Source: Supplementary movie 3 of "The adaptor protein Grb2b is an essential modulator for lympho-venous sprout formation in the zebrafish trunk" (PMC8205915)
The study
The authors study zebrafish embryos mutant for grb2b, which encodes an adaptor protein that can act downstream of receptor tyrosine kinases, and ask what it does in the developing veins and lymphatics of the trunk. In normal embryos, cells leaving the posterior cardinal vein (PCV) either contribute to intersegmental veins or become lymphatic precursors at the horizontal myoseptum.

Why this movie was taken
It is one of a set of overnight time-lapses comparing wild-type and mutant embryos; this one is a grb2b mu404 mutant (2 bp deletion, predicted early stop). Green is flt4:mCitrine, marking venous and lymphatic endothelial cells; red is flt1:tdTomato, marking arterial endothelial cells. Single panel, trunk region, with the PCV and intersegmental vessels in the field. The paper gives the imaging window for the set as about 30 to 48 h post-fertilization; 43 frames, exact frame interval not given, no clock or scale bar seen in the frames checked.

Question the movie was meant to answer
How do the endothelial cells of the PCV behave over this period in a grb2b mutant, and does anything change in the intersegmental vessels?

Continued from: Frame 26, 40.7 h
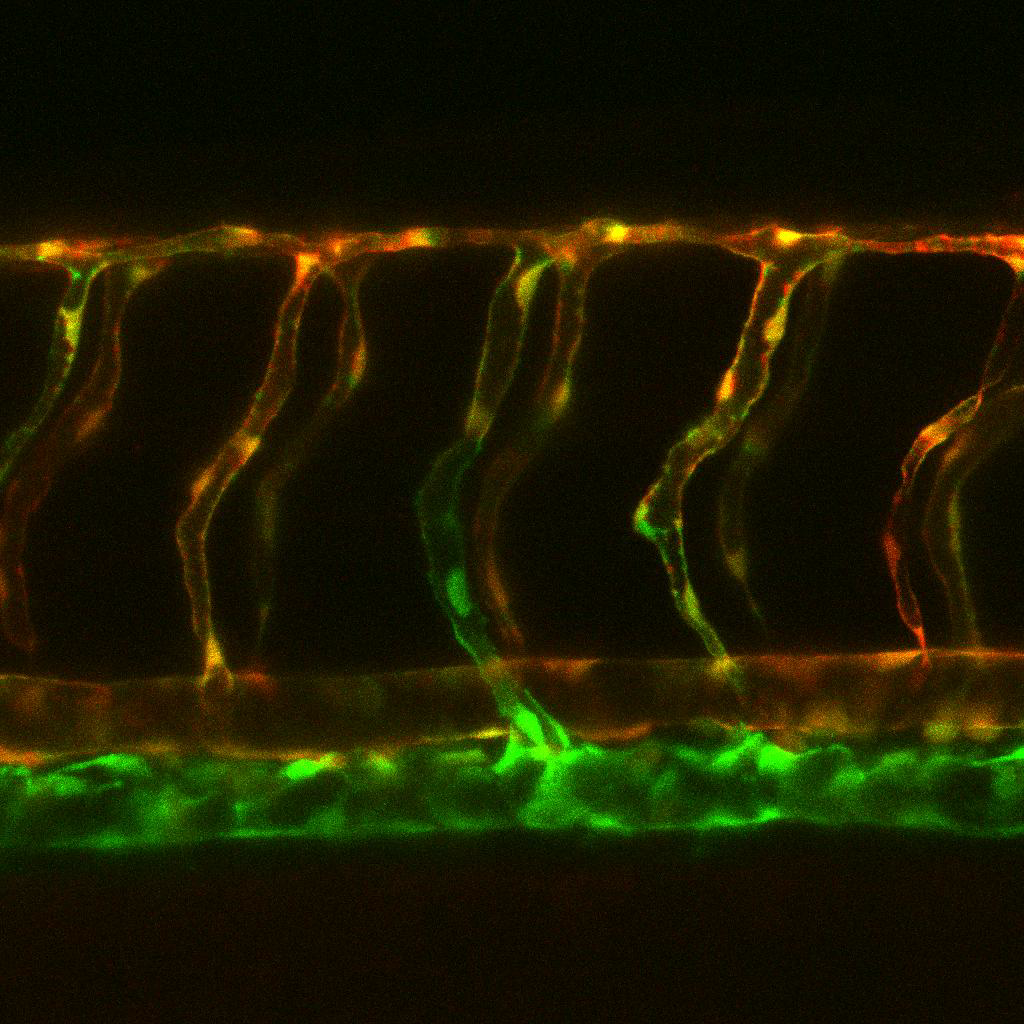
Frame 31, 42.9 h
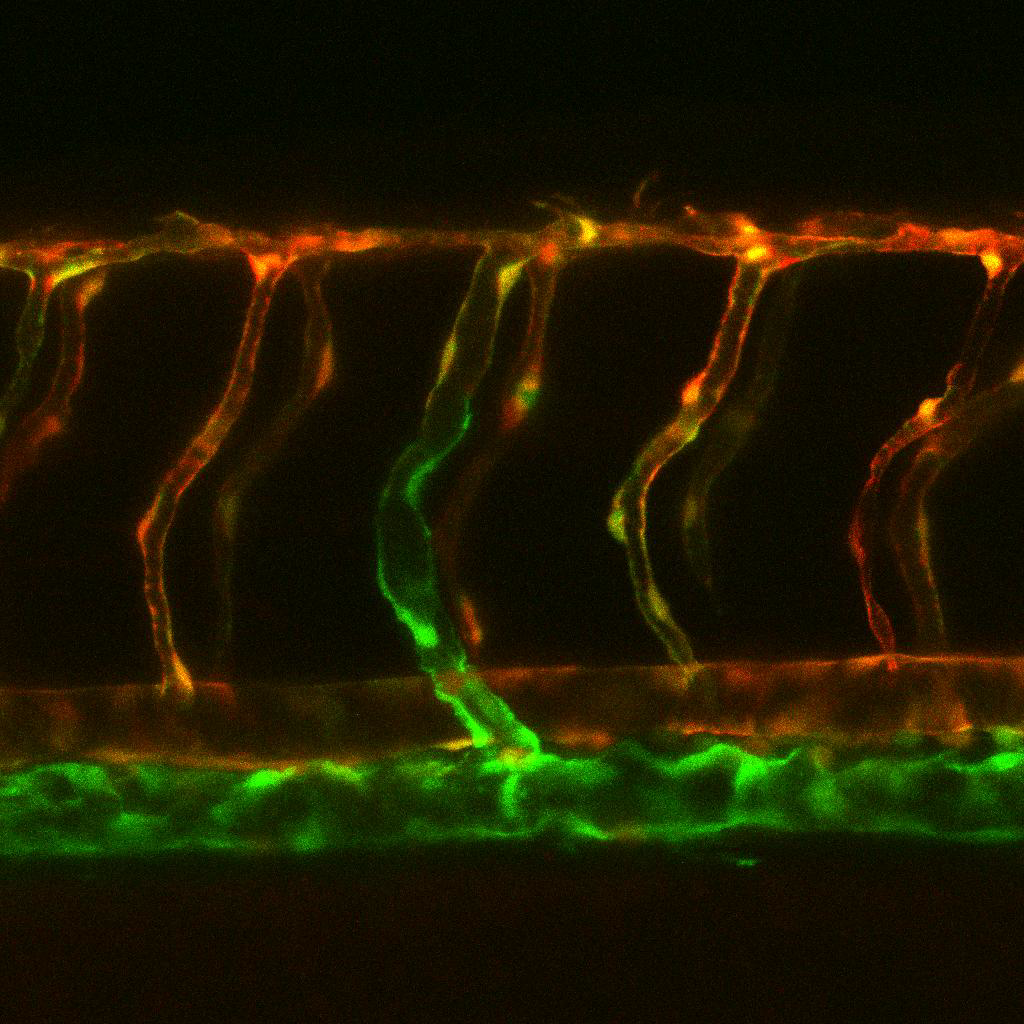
The mutant's secondary sprout now looks like an open venous tube, supporting the earlier lumen reading of the gap in the link. From 41.1 h its basal strands separate into two mCitrine-rich walls, and by 42.9 h the clear space between them runs over the aorta into a much wider ISV. A tdTomato-positive patch at the crossing could be the aortic wall or a retained arterial connection. In other embryos, most ISVs that stay arterial also pass through a lumenised three-way link with the vein before it disconnects (PMC6737902), so an open link does not yet prove conversion.

Venous cells are colonising the ISV in sequence. The compact flt4-high cell climbs to the bend by 42.0 h and stretches dorsally, while a second appears below it by 41.6 h. The dorsal stretch ahead of them still carries both reporters, again favouring immigration over flt4 induction in resident cells. In other embryos, such cells move against venous flow (PMC6294260); flow is not visible here.

The late-opening neighbour is now tubular almost to the aorta. Beneath it PCV cells arch without sprouting, and no flt4-high cell has settled separately at the myoseptum.

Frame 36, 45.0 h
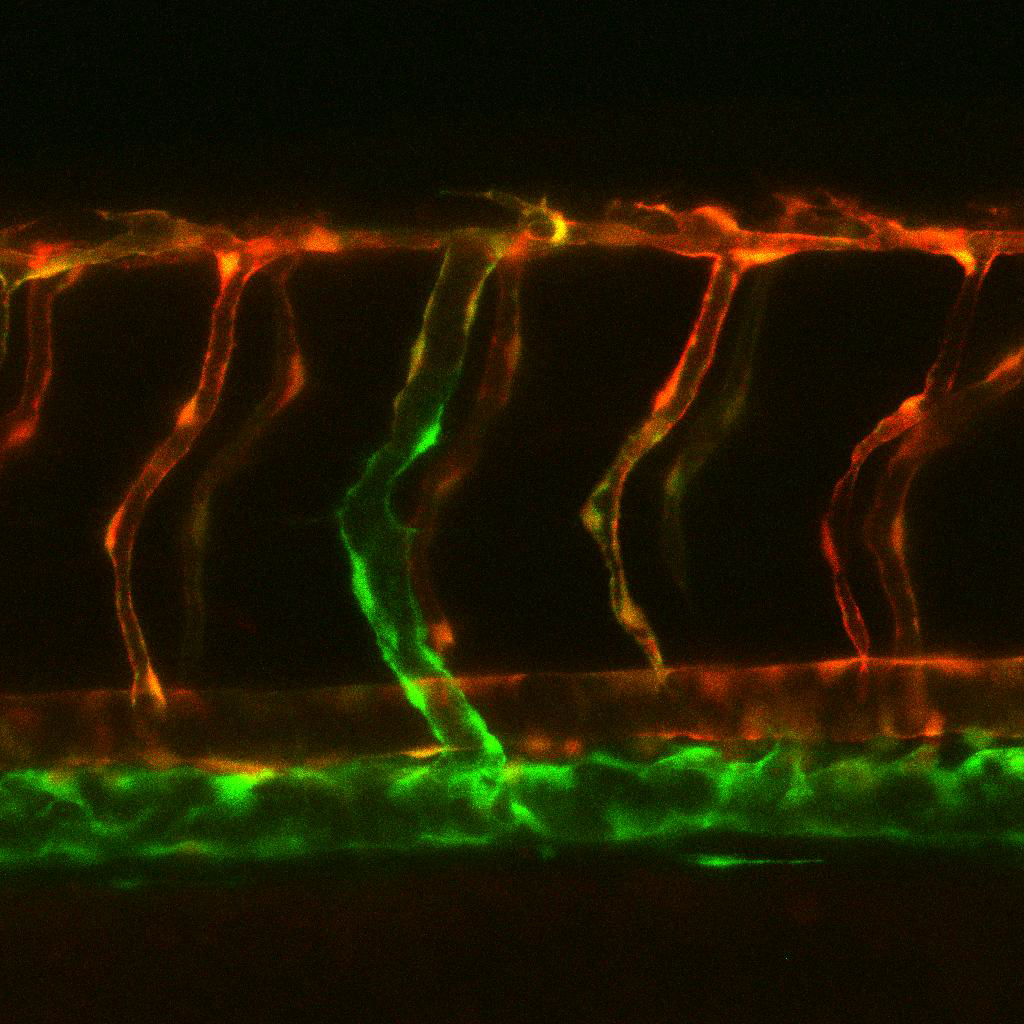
The mutant's remodelled ISV is consolidating its venous wall as the immigrant cells advance in turn. The leading flt4-high cell was stretched around the bend; after 44.1 h its bulk shifts dorsally and compacts above it, like a rear catching up with a front. Below, the second cell leaves its compact shape and spreads up the opposite wall, while mCitrine-rich walls thicken near the aorta, probably as more cells feed in. The dorsal stretch still carries both reporters. The tdTomato patch persists at the aorta, so a retained arterial link remains possible.

At the bend, a fine spike lengthens by 44.6 h, then shortens: probing, with no cell leaving for the myoseptum.

The late-opening neighbour's lower tube narrows and becomes irregular after 44.1 h, so its lumen is still unstable. PCV cells beneath raise spiky processes without crossing the aorta. Dorsal-vessel cells form loops and protrusions, perhaps starting a plexus. Beneath the PCV, a flt4-high strand elongates; its origin is unclear.

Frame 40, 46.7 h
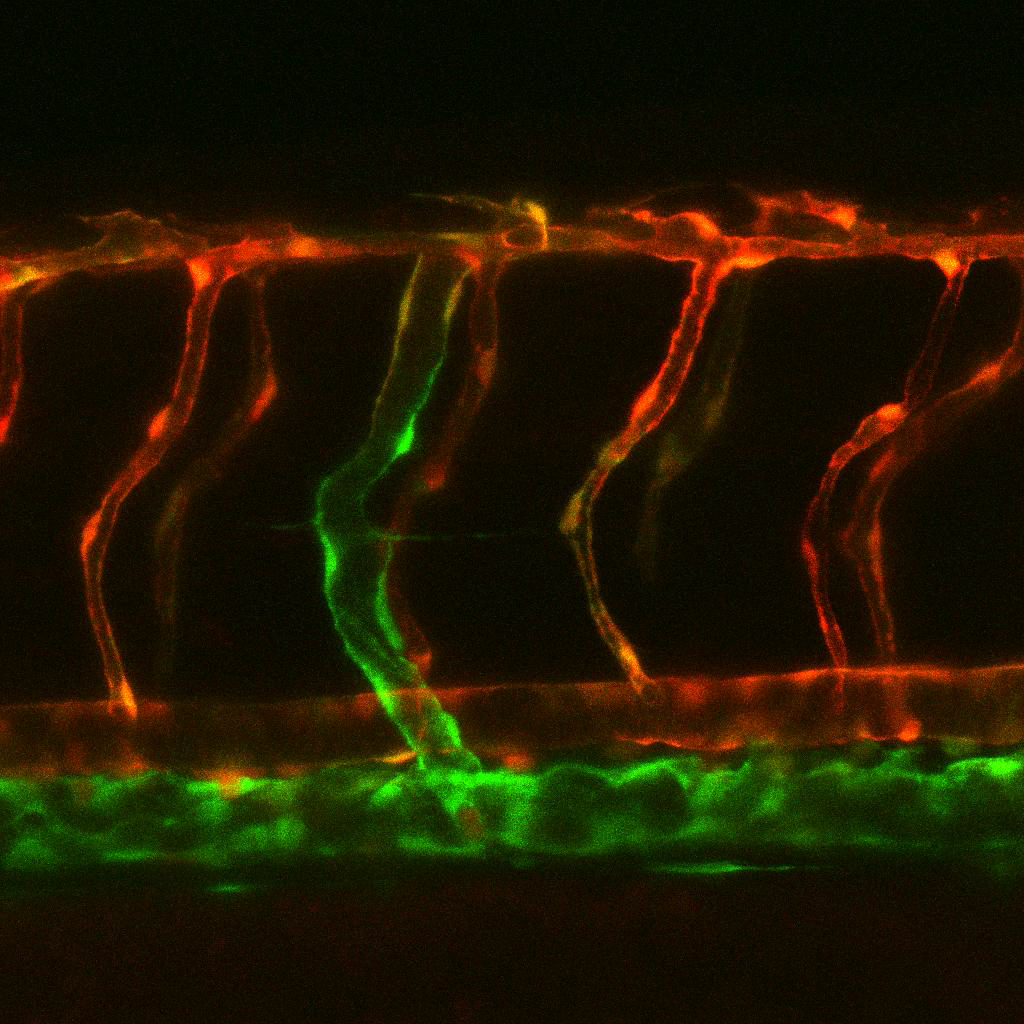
Venous cells at the remodelled ISV's bend are now reaching along what is probably the horizontal myoseptum. A thin mCitrine-positive process lengthens quickly between 45.0 and 45.9 h until it nearly reaches the neighbouring ISV's bend. It then persists, while a shorter one points the opposite way. Such straight paths suggest guidance by the myoseptum; in other work, local Cxcl12a and Vegfc draw lymphatic precursors there. No cell body has followed, so this is exploration, not lymphatic precursor settlement.

Behind them, the venous wall is still being remodelled. By 45.9 h an elongated flt4-high cell thickens along the lower wall and spreads upward to the process's base, perhaps supporting it. The leading cell has stopped above the bend, while the second still creeps dorsally along the opposite wall, at roughly a fifth of the speed at which the first climbed to the bend. Colonisation is therefore slowing but has not ended. The tdTomato patch at the aorta persists, leaving the arterial connection unresolved.

The late-opening neighbour remains narrow. Beneath it, PCV cells draw in their spiky processes and form smoother arches without sprouting, while a dorsal-vessel loop nearby widens.

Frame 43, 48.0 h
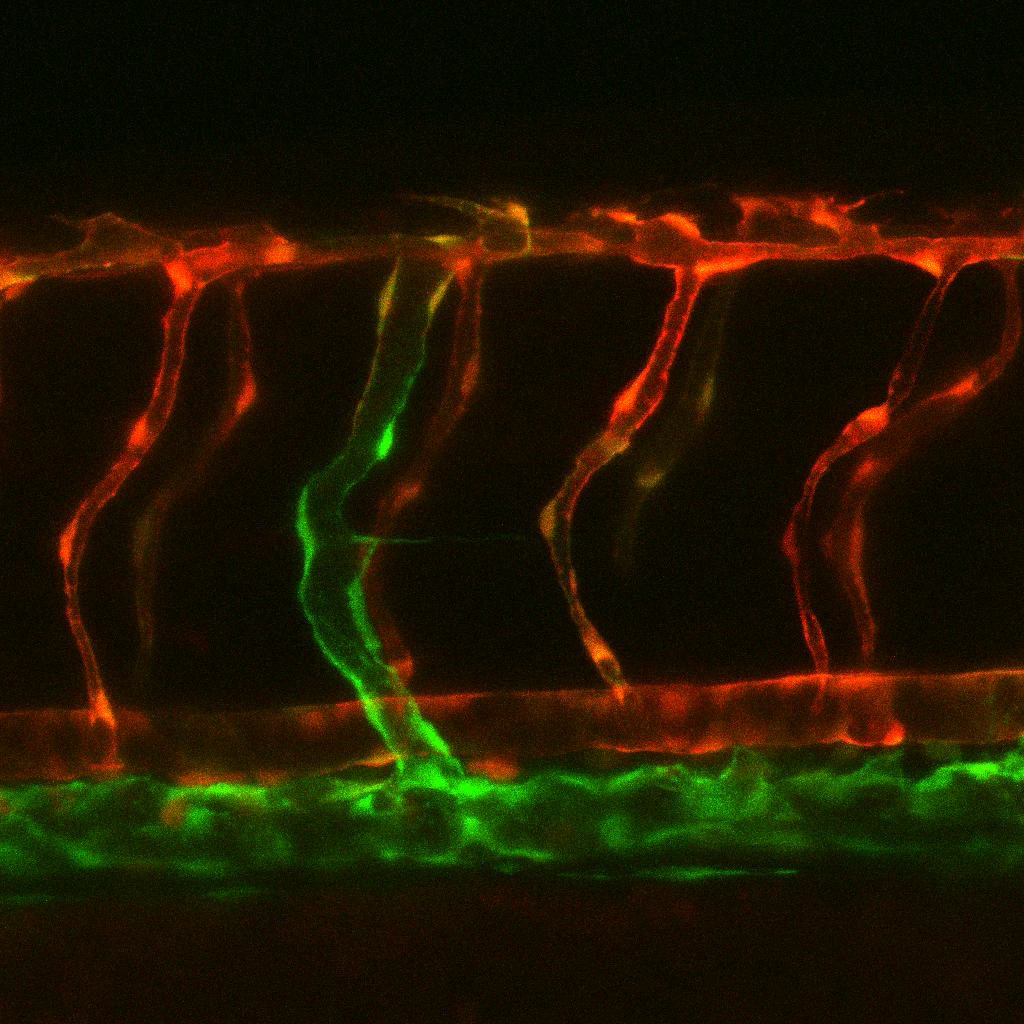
The mutant ends the movie with one ISV carrying a venous wall and a wide lumen continuous with its PCV root, but with no visible lymphatic precursor at the myoseptum. The long process at the bend persists and its root thickens by 48.0 h, while the opposite one fades, so the exploring cell may be committing to one direction. The flt4-high cell below rounds into a bulge at 47.6 h, then stretches again toward that root. It could be preparing to follow, but its body stays in the wall. The leading cell hardly moves, and the second only creeps, supporting slower colonisation.

An unbroken tdTomato-rich line of aortic roof still runs past the crossing. The patch there is therefore probably aortic wall seen with the ISV, and the movie gives no evidence that an arterial link is regressing. The late-opening neighbour gains a small clear space at its aortic base; PCV cells beneath again raise a spiky arch without crossing.

Without normal Grb2b, sprouting and venous remodelling of an ISV are therefore possible in this embryo, even though most of its PCV never completes a sprout.

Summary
Primary sprouts from the dorsal aorta build the ISVs and dorsal vessel; a second wave from the PCV then supplies veins and lymphatic precursors. In this mutant, the arterial network joined and opened unevenly, with several lumens hollowing, collapsing and reopening between 30 and about 40 h. A first PCV process crossed the side of the aorta at 32.1 h and had nearly faded by 33.9 h. A second rose at 36.4 h, met an ISV by about 37.3 h and thickened into a stable link by 38.1 h. Flt4-high bodies can be followed from the aortic crossing at 38.6–39.0 h up to the bend by 42.0 h, and from 41.1 to 42.9 h the link opened into a lumen running into a widened vessel. From 45.0 h the leading cell stalled while the second only crept dorsally. A process reached along the probable myoseptum from 45.0–45.9 h, but no cell body followed. The other ISVs in view gained no visible PCV link and became flt1:tdTomato-dominant.

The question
PCV cells in this mutant bulge, probe, retract and rearrange throughout, but they complete only one visible sprout: 38.1 h shows the link, 42.9 h its lumen, 48.0 h its persistence. That ISV gains a venous wall, although loss of its aortic connection is unproven. The wild-type movie of the set looks very different. There, PCV sprouts join every ISV fully in view within the first third of the frames, and flt4-high cell bodies leave the bends and form a continuous string along the myoseptum by about two thirds. The second mutant movie is more severe: one sprout rises partway over the aorta, never connects, and no cell reaches the myoseptum. This mutant therefore shows strongly reduced, but not abolished, secondary sprouting, and no precursor by 48.0 h. In other work sprouts start at about 30–32 h (PMC6737902), so the successful one here is probably late too, although the movie carries no clock. Three embryos illustrate the defect; counts over many segments and later stages must establish how often it occurs.

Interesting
1. The ISVs shift from mixed reporters to tdTomato dominance: tdTomato's share of their signal rises from about 0.4 at 32.6 h to 0.7 at 48.0 h. This is not peculiar to unconnected ISVs. It also happens late in the wild type, where all are connected, and in the other mutant, where several look barely open. Normal maturation, reporter perdurance and mCitrine bleaching (the PCV also dims) could all contribute, so arterial consolidation is a guess. Test with endogenous flt4 and flt1 transcripts, with and without blood flow.

2. The connected ISV was already hollow by 35.6 h, before contact, and then became about two and a half times wider, while its near-side neighbours narrowed. Venous cell addition could widen it. Alternatively, as the only visible drain for several arterial ISVs, it may carry unusually high flow. The widening is clear; the mechanism is a guess. Test by tracking nuclei and blood cells, and by slowing the heart after connection.

3. The myoseptal process persists for about two hours without its cell following, whereas wild-type cells move bodily along the same path. Weak Flt4–Erk signalling could limit that step, or the cell may simply have arrived late. Confidence is low, from one cell. Test with an Erk activity sensor, longer imaging of mutants and siblings, and endothelial grb2b rescue.

